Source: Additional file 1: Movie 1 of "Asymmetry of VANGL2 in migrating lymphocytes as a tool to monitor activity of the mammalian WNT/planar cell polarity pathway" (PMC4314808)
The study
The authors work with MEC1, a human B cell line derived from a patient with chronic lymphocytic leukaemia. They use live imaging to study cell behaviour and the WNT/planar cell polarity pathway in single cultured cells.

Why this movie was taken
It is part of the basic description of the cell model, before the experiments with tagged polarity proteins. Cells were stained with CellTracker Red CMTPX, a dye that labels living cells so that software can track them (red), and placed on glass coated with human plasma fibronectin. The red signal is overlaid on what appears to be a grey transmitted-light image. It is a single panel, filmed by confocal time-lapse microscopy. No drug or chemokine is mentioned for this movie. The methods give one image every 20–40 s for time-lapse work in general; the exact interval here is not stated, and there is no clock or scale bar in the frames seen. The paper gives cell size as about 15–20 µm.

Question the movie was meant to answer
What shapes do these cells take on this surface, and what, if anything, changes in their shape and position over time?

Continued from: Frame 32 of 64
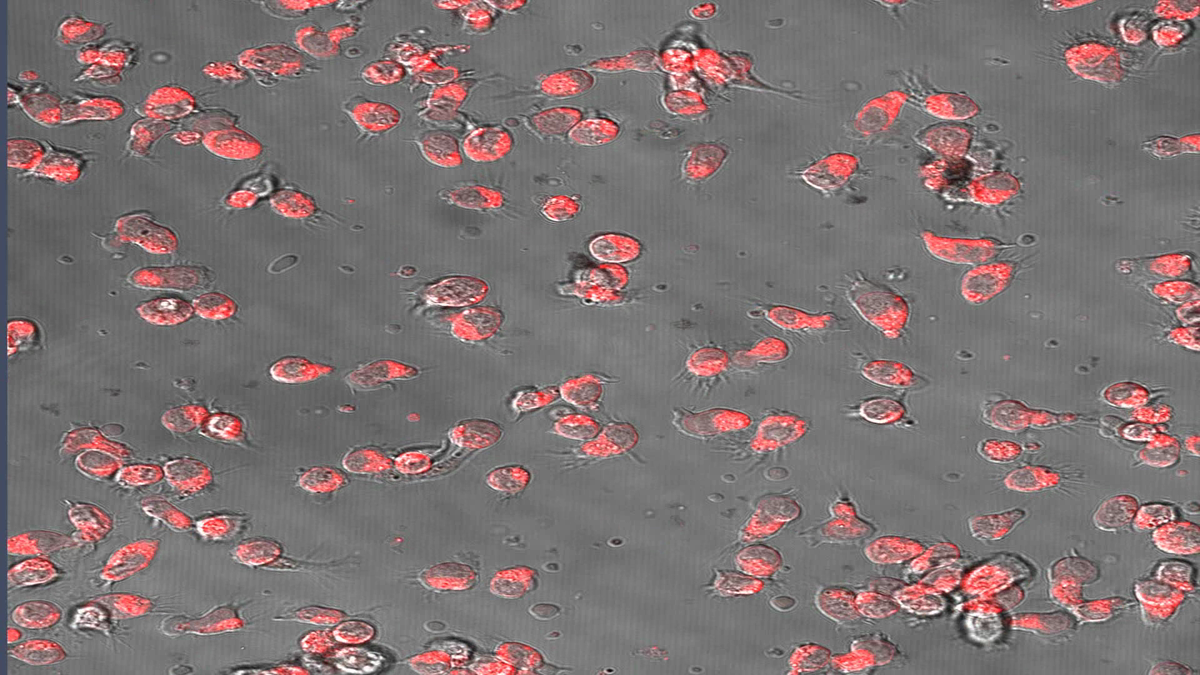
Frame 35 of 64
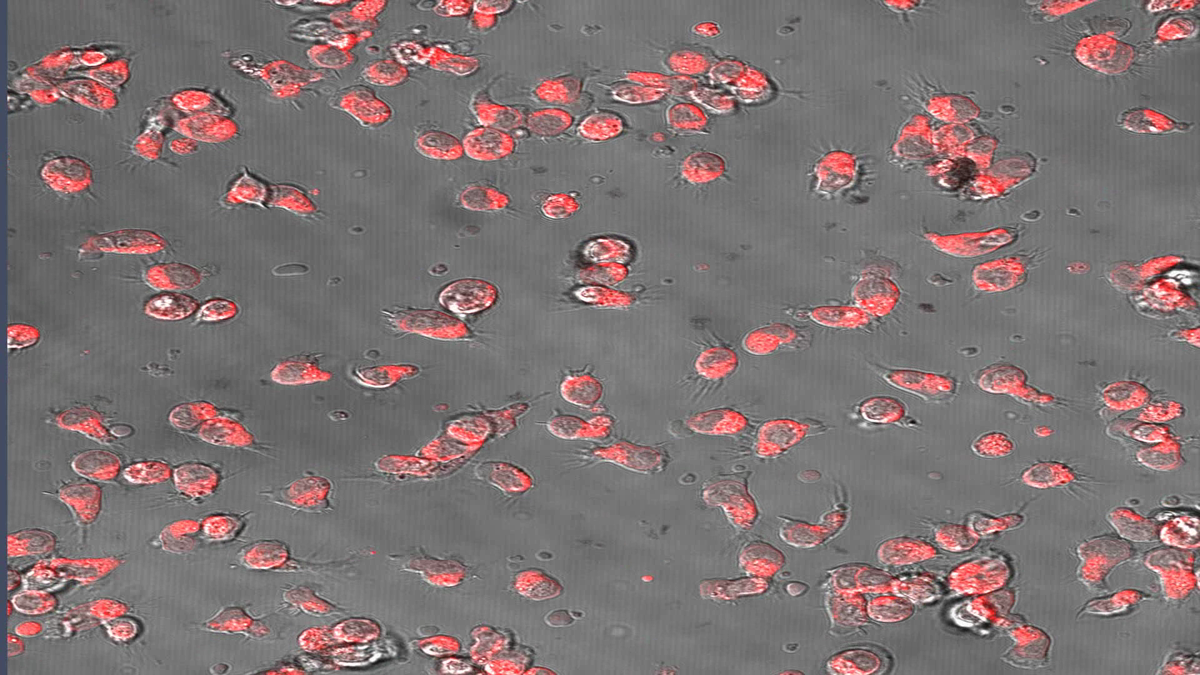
MEC1 cells can push new fronts away from a cluster while their rears stay attached to it. In the dark-centred cluster, the lower cell drives a dim lobe outward that starts narrow and then broadens, yet its CellTracker-rich end stays among its neighbours. Cell–cell or fibronectin adhesion may hold the rear while actin extends the front. On the cluster's other side, an elongated neighbour bends, swings its dim end inward and joins, so recruitment and escape coexist.

Just below, a pointed-tailed cell rounds its dye-rich rear as another crawler reaches it. It keeps a broad veil opposite that contact but travels little, so protrusion alone still does not ensure migration. In contrast, an oval cell becomes a wedge and advances about half a body length, its veil lying ahead of dye-rich cytoplasm. This again shows that dye position is an unreliable polarity marker.

The long-tailed cell near the right edge moves about one body diameter in a new direction. Its beaded tail shortens and follows, consistent with late rear release.

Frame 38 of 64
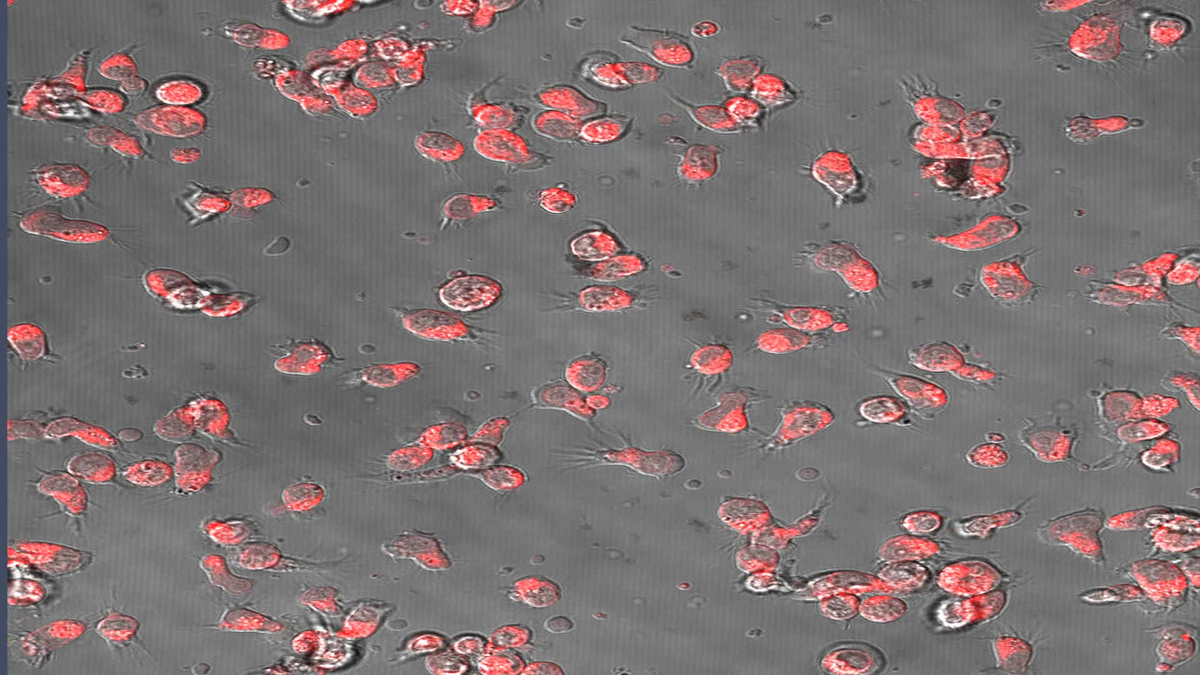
MEC1 clusters are breaking apart and re-forming by exchange of members. The loose cluster at top centre splits into smaller groups, while cells to its left gather into a denser clump. Near mid-right, one partner of a touching pair crawls off with its fringed, dim end leading, and the other joins an oval cell. Cell–cell adhesion here is evidently reversible.

Stable polarity carries some cells: near the right side, a knobbed cell advances about one body length with its broad end leading and its CellTracker-rich knob behind throughout. At the left, another crawler leaves a fine thread stretching back toward its former neighbours, probably a retraction fibre.

Below the knobbed cell, a cell with hairs on one flank instead builds a broad, fringed front roughly at right angles and creeps that way, probably through relocated actin assembly. Nearby, a wedge leaves its neighbours behind a widening veil, whereas an oval cell above the large cluster parts from its partner and rounds up, as adhesion or protrusion fails.

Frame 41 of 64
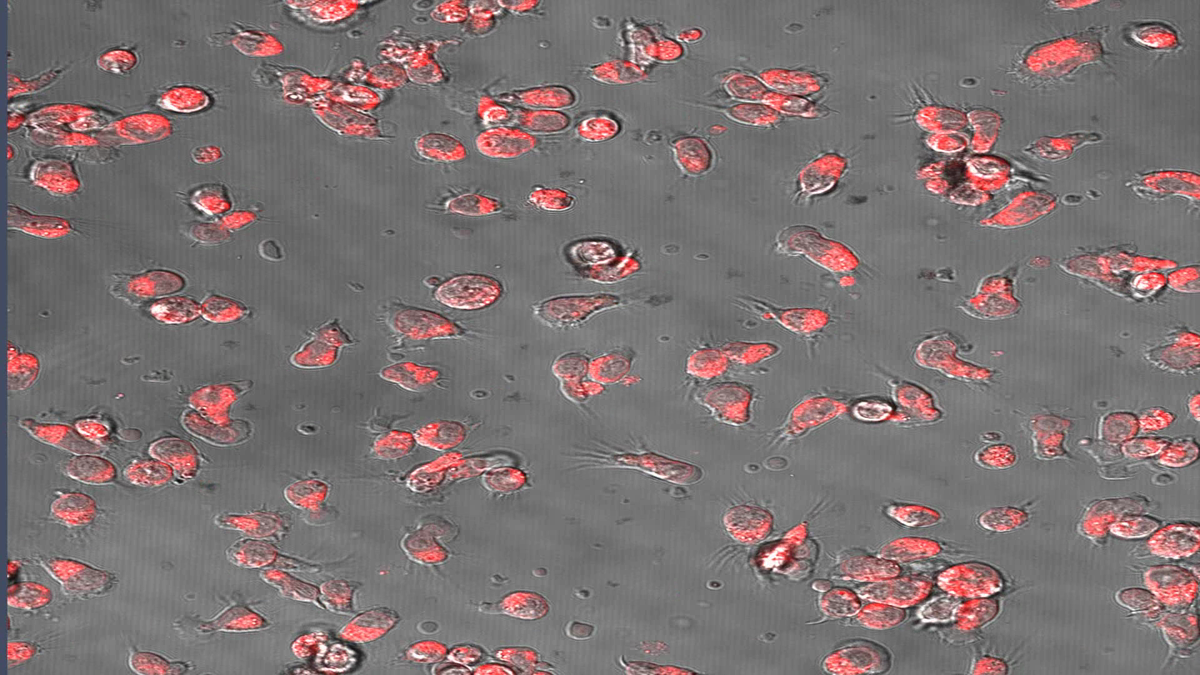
MEC1 cells are re-polarising faster than they travel. At the left, a round, fringed cell breaks symmetry within one frame: it raises a thick, ruffled edge on one flank and gathers CellTracker-rich cytoplasm on the other, yet hardly moves. In the nearby trio, the upper cell grows a fringed veil facing away from its partners, with dye-rich cytoplasm just behind it and a dim, probably nuclear, region at the back. Cytoplasm and nucleus can thus be arranged either way round as actin builds an edge. Below, a dim lobe swings around a dye-rich body and widens into a thin-edged crescent, although an overlapping neighbour could contribute.

Established axes still carry some cells. The thread-trailing crawler continues toward the left edge, and the knobbed cell near the right side advances most of a body length, broad end first. Near the centre, a long-haired cell stretches away from hairs whose tips hold, supporting anchored retraction fibres. One member of a touching pair to the right leaves and joins another cell.

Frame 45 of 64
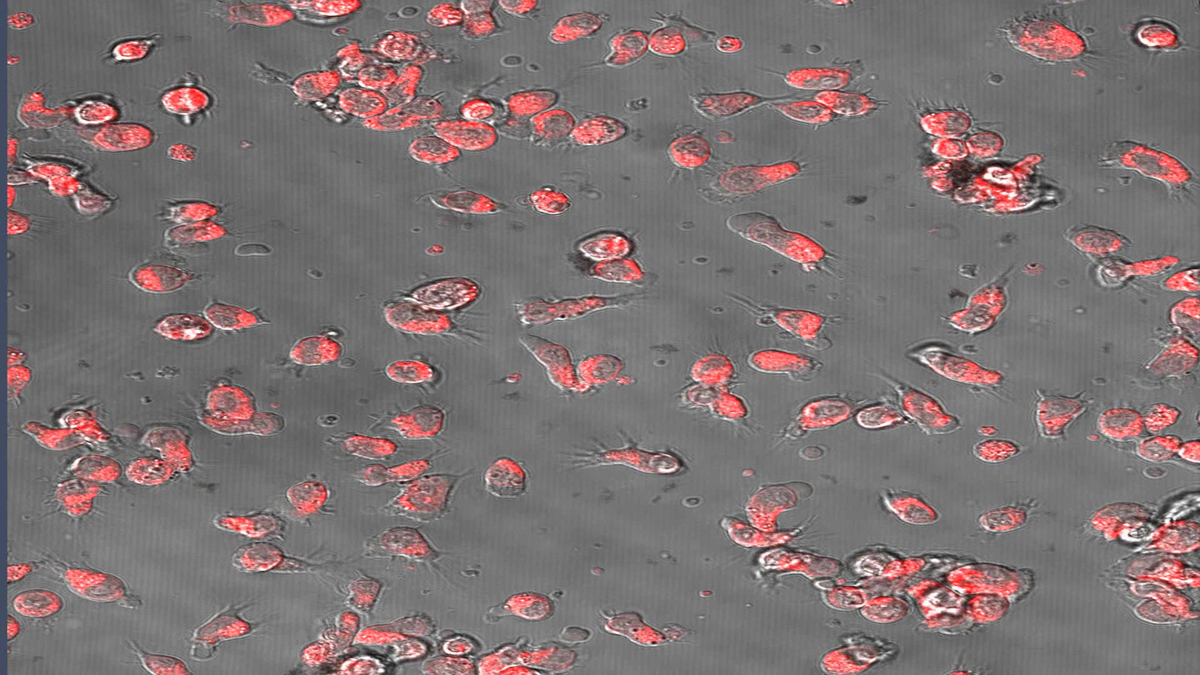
MEC1 cells are converting new polarity into travel only when the front appears to hold the surface. In the upper right, an oval cell turns its axis and sorts into a broad, dim, fringed front and a narrow, CellTracker-rich rear within about two frames, then crawls about a body length. Its neighbour below advances more steadily behind a wide veil, its rear following.

By contrast, a bent cell farther down raises a bright-edged ruffle at its front while its tail slightly lengthens. The cell barely travels, probably because this actin sheet lifts before integrins anchor it. The long-haired cell near the centre has also stopped advancing: its front shortens slightly toward the hairs, which still hold.

Contacts remain reversible. One cell leaves a group of four, drawing out a thin tail toward its partners, while a wedge and a crawler pile onto the dark-centred cluster. Between two neighbours, a round cell loses its bright halo and flattens, probably settling into firmer adhesion.

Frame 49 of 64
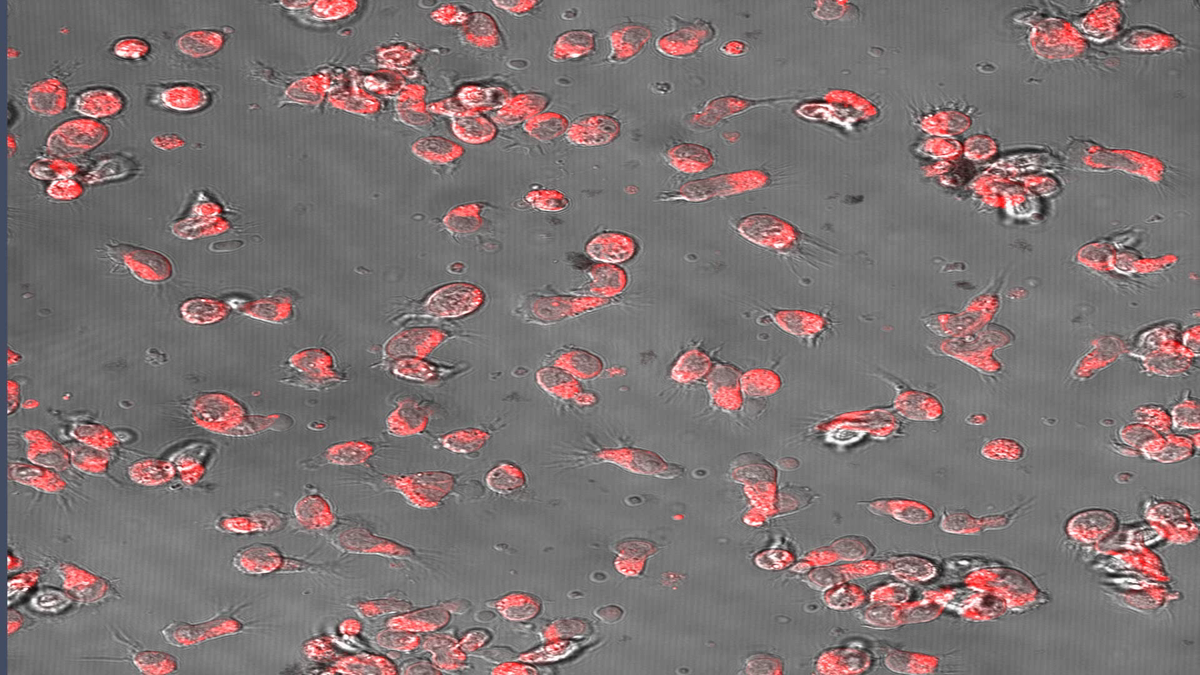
MEC1 cells are converting fronts into contacts while many rears stay anchored. Toward the right, the bent cell's bright ruffle gives way within a frame to a broad, dim lobe; this swings upward and spreads against the long-haired knobbed cell while its CellTracker-rich tail barely moves. The earlier lifted ruffle was therefore not a dead end: actin protrusion was probably redirected and stabilised. Nearby, a triangular cell builds a fringed front and crawls over a body length to a cluster, dye-rich end trailing.

Below, an oval cell shows protrusion preceding body transport. A clear lobe emerges opposite its hairs, dye-filled contents then enter through a narrow waist, and the old end stretches into a tail. Myosin II contraction probably drives contents into this bleb-like or actin-built front.

Protrusion also fails: in the upper right, the cell previously steady behind a wide veil loses it and rounds up, its rear drawing in and leaving long hairs, probably retraction fibres. Its narrowing neighbour still creeps forward.

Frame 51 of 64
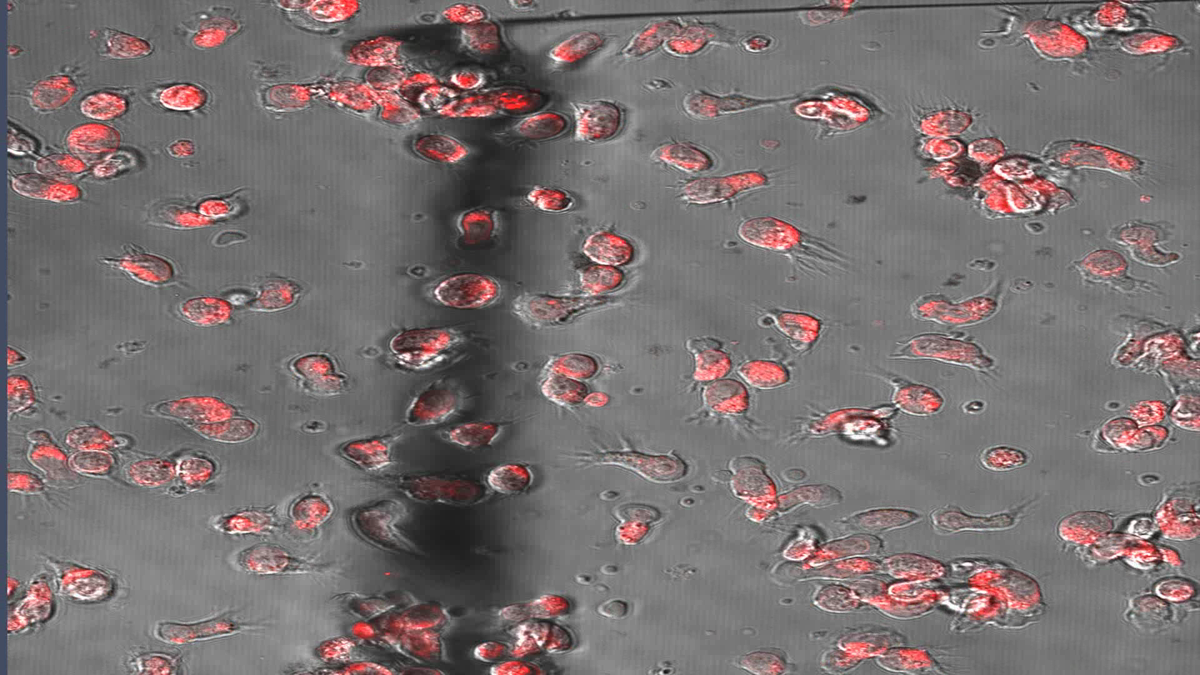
MEC1 cells are separating and pushing out lobes while their old rears often stay put. The stacked cells right of centre lie end to side at first, then part, and each draws out along its own axis. Beyond them a touching pair splits, one partner rounding and the other curving. Adhesion between cells gives way as each re-polarises, although pulling by the fronts could also break it.

Next to the dark-centred cluster, an elongated cell crawls into contact, dim end leading and CellTracker-rich rear behind. Above the large lower cluster, a dim lobe extends away from a neighbour while its narrow end stays attached, probably actin protrusion against a held rear. The stalled, long-haired cell rebuilds its pointed front as a broad lobe, yet its hairs stay planted and it gains little ground. Left of centre, an oval cell loses its hairs and rounds up within a frame.

A dark shadow crosses one strip of cells, so dimmer dye there need not mean dye loss.

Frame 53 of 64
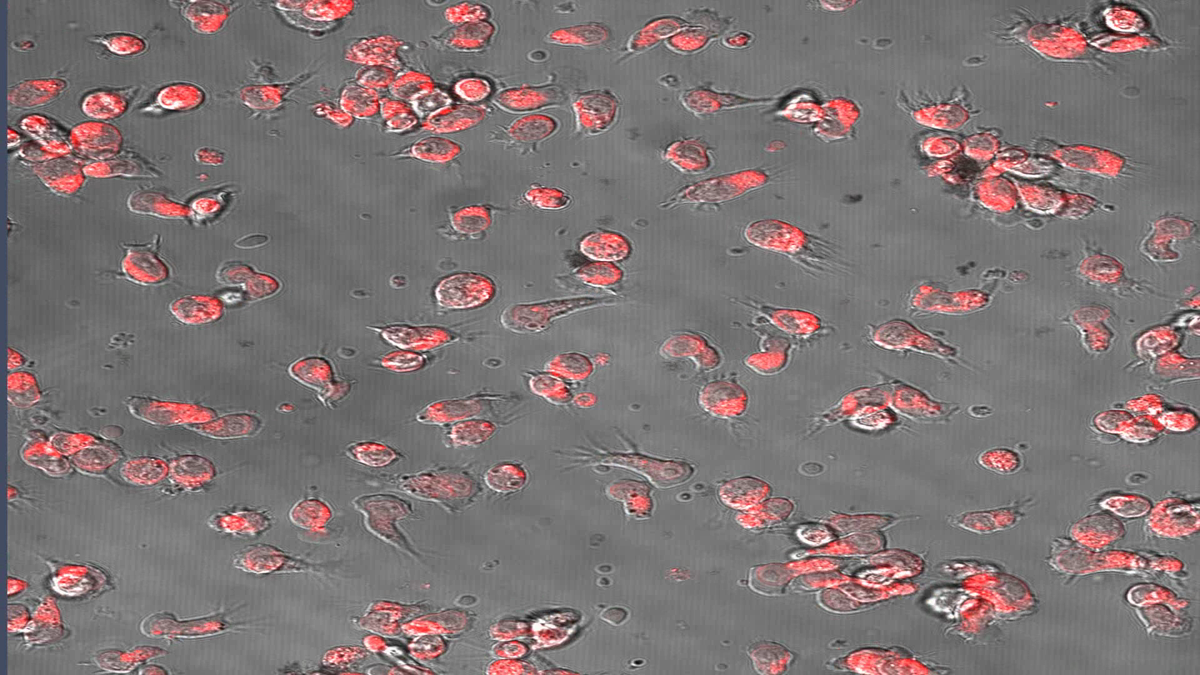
MEC1 cells are redirecting their fronts and swapping partners. Just left of the bent cell near the centre-left, an oval cell pushes out a rounded, clear lobe through a narrow neck within one frame. The lobe then shrinks as CellTracker-rich cytoplasm enters its base, while the body barely moves. This resembles a bleb: myosin II pressure probably lifts membrane off the cortex before actin rebuilds beneath it, although a thin actin-built lobe is possible.

The bent cell keeps its broad, fringed front and draws its rear into a finer, longer tail without travelling far, so the rear probably remains anchored.

Right of centre, a trio breaks up: one member curls away, another crawls into contact with a neighbour above, and the third stays, fringed. The large lower cluster also splits into two groups within the last frame, again showing weak, reversible cohesion.

With the shadow gone, most shaded cells show dye again, confirming an optical cause. The bent cell still looks dim, but its total signal is close to what it was before it flattened, while its footprint has roughly doubled. Spreading the same dye over a thinner body, rather than losing dye, probably dims it.

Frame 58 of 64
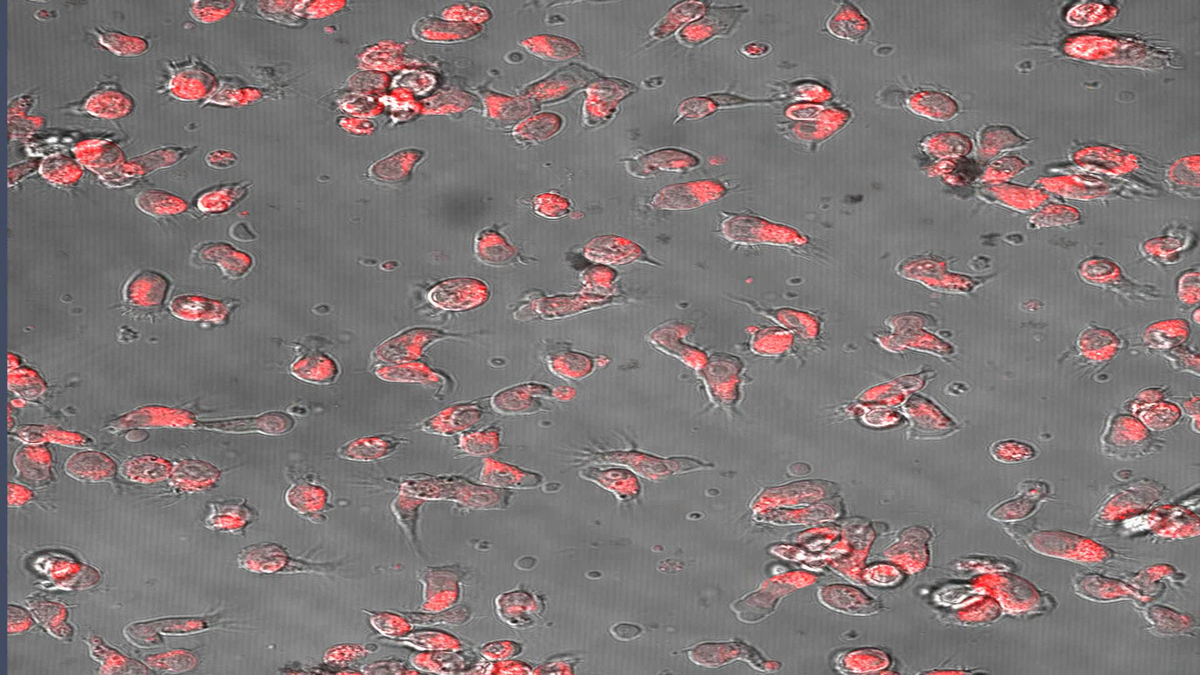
MEC1 cells are abandoning fronts and building new ones elsewhere on the same cell, often with little travel. Left of centre, one cell extends a clear lobe through a thin neck, withdraws it within about two frames, and grows a hair fringe on the opposite side while its body stays nearly in place. Probably the lobe never adhered, so myosin II contraction pulled it back as actin assembled elsewhere. A neighbour swaps its upper hairs for a thin-edged crescent below, which then becomes fringed.

Other lobes hold. Between these cells, a dim lobe enlarges as CellTracker-filled contents pass through its waist, carrying the cell about half a body length. Farther down, a dim-ended cell advances but draws out a long neck still touching its dye-rich neighbour, consistent with a held rear.

Contacts keep turning over: one cell crawls out from beneath the top cluster, while a bright-rimmed round cell loses its halo and meets a crawler. The bent cell's front joins its neighbours, yet its long tail stays planted.

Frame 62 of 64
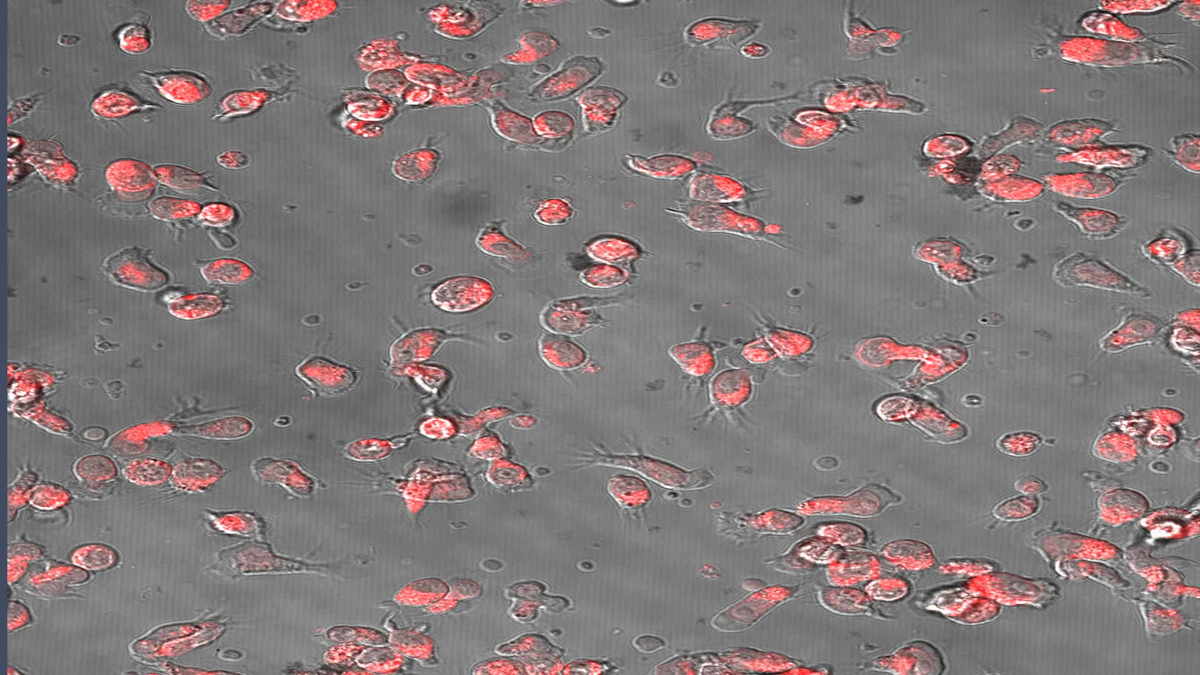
MEC1 cells are still trading round bodies for flat, polarised ones. Two round cells trailing hairs, one near the right edge and one at the lower left, spread within about four frames into dim, thin-edged wedges whose tails stay nearly in place. Actin is probably flattening each cell against fibronectin, and a thinner body could itself dim CellTracker. A neighbour of the right-hand cell does travel, moving about two-thirds of a body length with a widening front and dye-rich rear.

Held rears resolve in opposite ways. At the left, the dim-ended cell thickens its neck and loses ground as its front draws back toward its partner. The bent cell's planted tail instead shortens and fills with dye, again suggesting that flattening, not dye loss, had dimmed it, though an overlapping neighbour could contribute.

Partners also change. One cell swings out of the trio at right and joins the cell above, which extends a rounded lobe away from that contact. Another leaves the dark-centred cluster, whose overlapping members fan apart.

